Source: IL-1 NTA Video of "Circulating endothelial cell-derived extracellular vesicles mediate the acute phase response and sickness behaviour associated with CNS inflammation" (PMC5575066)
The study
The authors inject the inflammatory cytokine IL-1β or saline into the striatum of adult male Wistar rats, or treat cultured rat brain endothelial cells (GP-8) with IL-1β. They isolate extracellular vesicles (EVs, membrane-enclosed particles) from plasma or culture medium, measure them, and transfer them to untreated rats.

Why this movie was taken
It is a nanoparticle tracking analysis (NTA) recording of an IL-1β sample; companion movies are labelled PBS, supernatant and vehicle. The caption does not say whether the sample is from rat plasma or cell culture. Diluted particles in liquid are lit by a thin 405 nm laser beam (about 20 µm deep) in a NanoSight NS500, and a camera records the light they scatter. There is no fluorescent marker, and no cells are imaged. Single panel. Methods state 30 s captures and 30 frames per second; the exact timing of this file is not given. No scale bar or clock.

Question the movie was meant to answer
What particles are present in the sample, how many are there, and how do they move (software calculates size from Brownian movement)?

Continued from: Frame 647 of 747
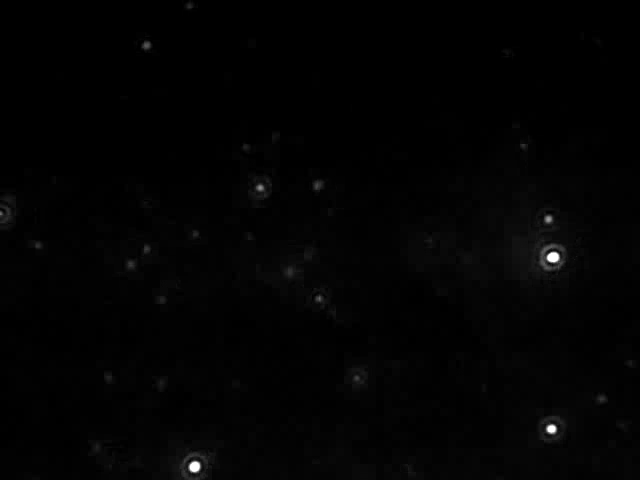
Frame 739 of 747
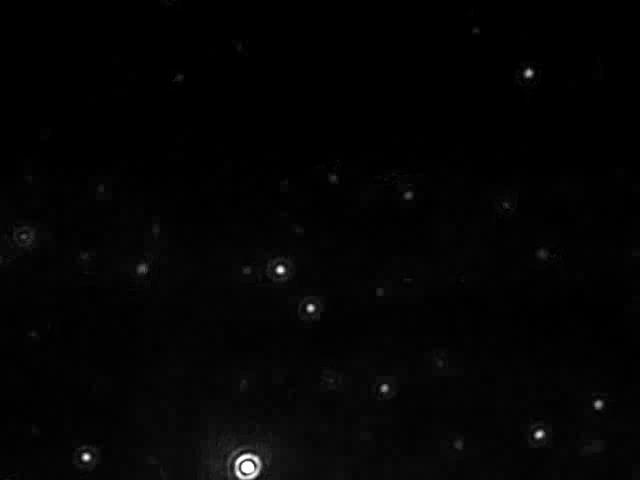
Brownian motion continues, and the weak shared drift is no longer evident: the newcomer now lingers almost in place. Meanwhile, its dimmer neighbour moves well inward, while the bright particle along the lower edge travels the opposite way by a similar amount. Such opposed paths fit separate thermal jostling, though flow differing with depth could contribute. This is among the cleanest stretches for sizing.

The newcomer fades from saturation to a faint spot, probably by leaving the brightest part of the light sheet, and with its neighbour gone any case for attachment weakens further. A brief cluster of particles near the center also disperses, so it was not a stable clump. The giant scatterer's glow, or that of another body, flickers up faintly near the lower edge midway and disappears again, without hiding the particles around it.

The lower-edge particle, apparently the same one throughout, dims and then flares with a broad halo and a ringed core. Defocus and strong scattering explain this better than growth; it may be a large vesicle or aggregate. The sample remains mixed and trackable, but attributing its contents to IL-1β requires the controls.

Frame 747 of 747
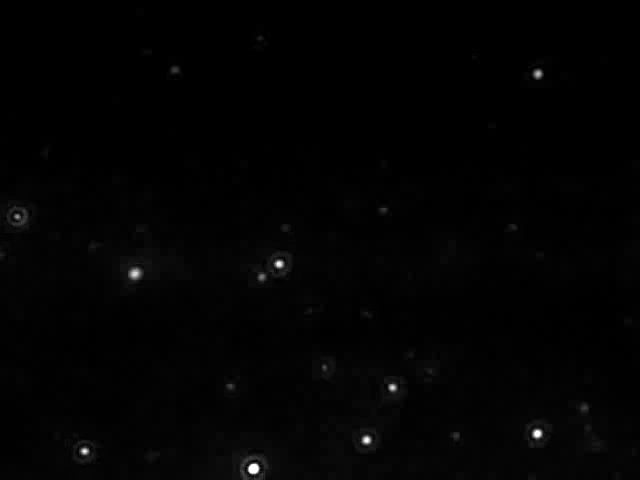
Brownian motion carries the suspension to the end of the recording with no clear shared drift: a bright particle far above the former glow and the lower-edge one shift one way, a particle near the former glow shifts the other, and several barely move. One of two bright central particles fades almost away as another emerges gradually, nearly in place, near the lower edge, consistent with exchange through the light sheet. A dim particle nears the remaining central one and brightens, but this does not show binding. The lower-edge particle loses its halo and outer ring, supporting defocus over growth.

A ringed particle at the side flares and dims twice within a few frames, while a neighbour does roughly the reverse. Diffusion in depth seems too slow for such swings with so little sideways movement, so I leaned on it too heavily. Over the slower part of the recording the brightness of well-separated particles does not rise and fall together, so a flickering beam is an unlikely cause; an irregular body tumbling is likelier here. The movie shows a mixed, trackable population, but not its identity, origin or dependence on IL-1β.

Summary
The particles, whose source (plasma or culture) is unstated, passively scatter laser light. Water molecules jostle them, smaller particles diffuse faster, and tracking converts this motion into size. No cells are responding here.

Frame numbers give the timeline; at the stated 30 frames per second, 747 frames would last about 25 s. At frame 19 a few dozen separate particles are detectable, jostling independently on a weak shared drift. Between frames 51 and 53 bulk flow, probably the instrument advancing sample, abruptly sweeps them into parallel streaks. It continues in surges to about frame 113, carrying giant scatterers through, then slows sharply by 127. A current remains and decays slowly: from about 185 the random step exceeds the drift per step, and by 317–351 drift is not detectable. Weak drift returns along the old direction around 393–463, swings sideways at 463–532, runs along the old direction again at 555–647, and is nearly absent at 647–747. Particles repeatedly brighten and dim, probably through tumbling or movement in depth. A giant scatterer's glow masks one corner for much of 205–395. Its rim advances with the current at constant size, so it is carried slowly while rotating, not stuck. The glow collapses by 401 and later glows are brief and weak.

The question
The movie answers this partly. It shows a sparse, mixed population of mostly faint particles, some much stronger scatterers and rare giant ones (frames 19, 83, 93, 113, 287, 747). About 35 particles are typically detectable per clear frame, but concentration needs the observed volume, the dilution and repeated captures, and the glow hides some particles. Motion is clearest: directed flow in frames 53–125, then Brownian wandering, cleanest at 317–351 and 647–747. I measured no sizes, flow frames should not be used for sizing, and residual drift should be subtracted elsewhere. Scatter alone cannot distinguish vesicles from lipoproteins or aggregates (the same limit is described in PMC12281464). The companion recordings do not support an obvious IL-1β excess: PBS holds only a few strong particles, but the vehicle sample shows at least as many clear particles as this one. Camera settings and dilution may differ, so this is not a measured comparison.

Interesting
1. Giant scatterers pass at frames 83–121, and another's glow shifts at 205–395. They could be aggregates, cell debris or bubbles. I am confident they scatter far more than the other particles, but not what they are. Very strong scatterers with lobed glows also occur in the vehicle recording, and a large ringed one in the supernatant, so they are not specific to IL-1β. Degas and filter samples, count them across replicates, and use electron microscopy with membrane dyes.

2. Some particles flare almost in place, notably at 555–647 and 739–747, often within two frames. Distant particles do not flicker together, which argues against beam vibration and leaves tumbling of irregular vesicle clusters or protein aggregates, or movement in depth; confidence is moderate. A strong particle in the PBS recording also swings more than twentyfold in brightness, so flaring is not a vesicle property. Record spherical beads under identical settings, measure polarised scattering, and examine shapes by cryo-electron microscopy.

3. A companion stays close to one bright particle from about 323 to 381, passing round it before the two separate. Their steps are not correlated and independent particles could stay this close by chance, so tethered vesicles are a low-confidence guess. Use three-dimensional tracking of many pairs, and test whether pairs persist on dilution or after protease or DNase treatment.

